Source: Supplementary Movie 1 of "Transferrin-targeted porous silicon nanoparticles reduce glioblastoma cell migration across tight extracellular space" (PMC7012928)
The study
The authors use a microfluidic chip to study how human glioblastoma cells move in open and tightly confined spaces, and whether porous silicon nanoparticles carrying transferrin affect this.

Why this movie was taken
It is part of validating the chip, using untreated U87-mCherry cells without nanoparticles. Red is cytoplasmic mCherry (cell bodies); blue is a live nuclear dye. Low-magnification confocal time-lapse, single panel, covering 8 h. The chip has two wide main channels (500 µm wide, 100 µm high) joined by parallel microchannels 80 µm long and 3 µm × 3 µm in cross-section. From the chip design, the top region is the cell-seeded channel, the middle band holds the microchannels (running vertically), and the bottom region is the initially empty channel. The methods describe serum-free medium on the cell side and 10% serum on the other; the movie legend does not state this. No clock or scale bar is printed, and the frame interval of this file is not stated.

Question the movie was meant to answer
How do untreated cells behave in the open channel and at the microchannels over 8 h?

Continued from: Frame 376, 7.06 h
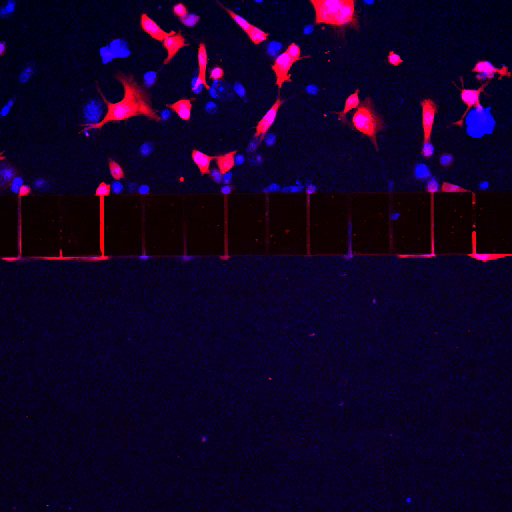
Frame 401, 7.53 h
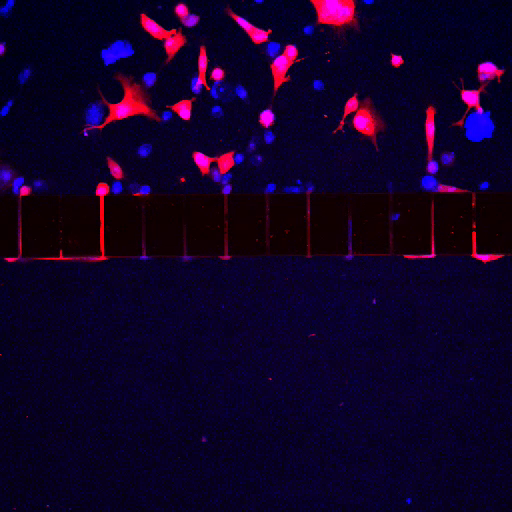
The spindle cell in the seeded channel has completed its retraction, collapsing from roughly 50 µm long to a sphere about 20 µm across. Its tail had been shortening for hours, so progressive adhesion loss under cortical tension probably led to this, though mitotic rounding or early death remains possible. The cell that rounded at 5.18 h is still a single sphere, too long for a typical mitosis.

Nuclear squeezing goes on at the eighth entrance: the dye inside now reaches about 20 µm while the nuclear signal at the mouth falls, as the ninth-channel nucleus did when it began to enter.

Above the right-hand entrances, the long cell narrows as its rear pulls in and its lower end extends. The nucleus below it and another near the mouth each shift about 15–20 µm toward the wall, one of the clearer displacements so far. At the second-from-right entrance, overlap hides the earlier nucleus, and the mCherry below has pulled about 10 µm away from the mouth. Faint nuclear dye near that channel's exit was already rising before this, so it is not evidence that the mouth nucleus entered.

The rightmost tail stays withdrawn, supporting true release, while the cell's exit arms shorten around the nucleus. Neither cell has crawled onto the open floor.

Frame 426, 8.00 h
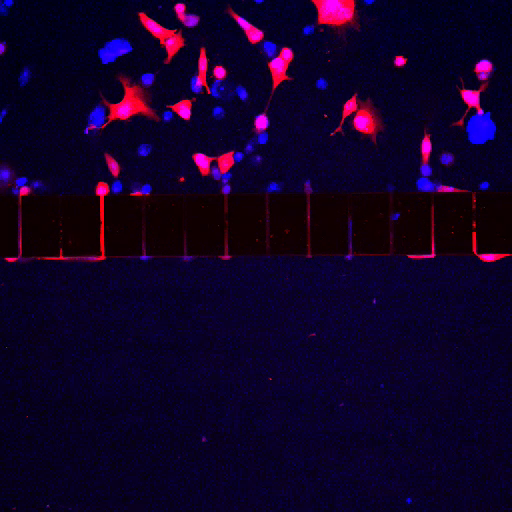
The long cell above the right-hand entrances advances rear-first: its trailing end pulls in about 30 µm and its nucleus moves roughly 20–25 µm toward the wall, while its front stays near the nuclei crowding the mouth. Myosin-driven tail release probably carries the nucleus forward. The upper edge cell also contracts, losing its side arm and rounding up.

The rightmost cell's body shifts about 6–8 µm along the exit wall, drawing out the link to its residual tail. Its nucleus is now past the exit, the most complete passage, though the cell follows the wall rather than the open floor. At the eighth entrance the nuclear signal outside shrinks to a small mCherry-filled knob while dye inside reaches 35–40 µm, so this nucleus is part-way into its channel. The ninth-channel nucleus still lies mostly inside with its front at the exit, and the third-entrance nucleus stays outside.

Over 8 h, cells reshaped readily and sent cytoplasm through the channels well ahead of their nuclei. Many nuclei stayed at the mouths, but those that entered did so within about two hours and were then slow to leave. That fits nuclear squeezing as a limiting step, although this movie does not test the cause.

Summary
U87 cells combine adhesion, protrusion and contraction to move, and in a 3 µm channel the nucleus must also deform. At 0.00 h cytoplasm already spanned several channels while nuclei sat at the mouths. In the open channel, cells reshaped more than they travelled: nuclei that could be followed throughout ended about 11 µm (median) from where they began. Tails retracted (4.24–5.65 h), some contracted cells repolarised (5.18–6.51 h), and others rounded (5.18, 7.53 h). Myosin-driven tension probably drove much of this.

The clearest invasion event was in the ninth channel. A nucleus at the mouth fed in as a thin tongue, was wholly inside by 1.88 h as a streak about 50 µm long, and reached the exit by 3.26 h, then stayed mostly inside to the end. The rightmost cell, already mostly through at the start, eased its nucleus out over hours, released its tail at 7.06 h, and shifted along the exit wall by 8.00 h. A dim nucleus probably emerged from the fourth channel (4.88–5.65 h), and another began entering the eighth (7.06–8.00 h). The third-entrance nucleus stayed outside throughout.

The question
Largely answered, qualitatively. In the open channel, untreated cells are dynamic, with repeated extension, retraction and rounding but limited net travel (0.00, 3.93, 5.65, 8.00 h). At the microchannels, they send cytoplasm through readily while many nuclei remain at entrances, yet nuclei can pass: one entered completely (0.00–1.88 h), one came out (0.00–8.00 h), and others did so less clearly. No spread cell colonised the open floor; cells that emerged stayed on the wall.

Speeds and a crossing rate are coarse: the file holds only 18 distinct time points about 28 min apart, expression is uneven, nuclei overlap, and few cells are informative. The movie cannot show whether serum guides invasion or whether nuclear stiffness limits it.

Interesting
Exit-side processes follow the wall and re-enter channels. The second-channel protrusion shortened, re-extended by 2.35 h and shortened again; another cell's tip briefly entered a neighbouring exit (4.88 and 6.51 h). Contact guidance could outweigh serum attraction. The behaviour is fairly clear, the cause uncertain. Vary wall geometry and remove or reverse the serum gradient, with membrane and actin labels.

The ninth-channel nucleus entered fast and left slowly. Its rear moved about 14 µm between 1.88 and 2.35 h, but only some 10 µm more by 3.65 h and little afterwards, although its front was at the exit. Weak pull from a poorly attached front, a ruptured nucleus or a dying cell could each explain this. The movement is well supported, the cause open. Image lamin, an NLS reporter and cGAS at high resolution, with a viability dye.

More mCherry cells look compact or spherical by 8.00 h, and one sphere persisted from 5.18 h without dividing. Serum starvation, light stress or early death could weaken adhesion. The trend is moderately certain. Compare serum and illumination doses using caspase, mitotic and adhesion reporters.

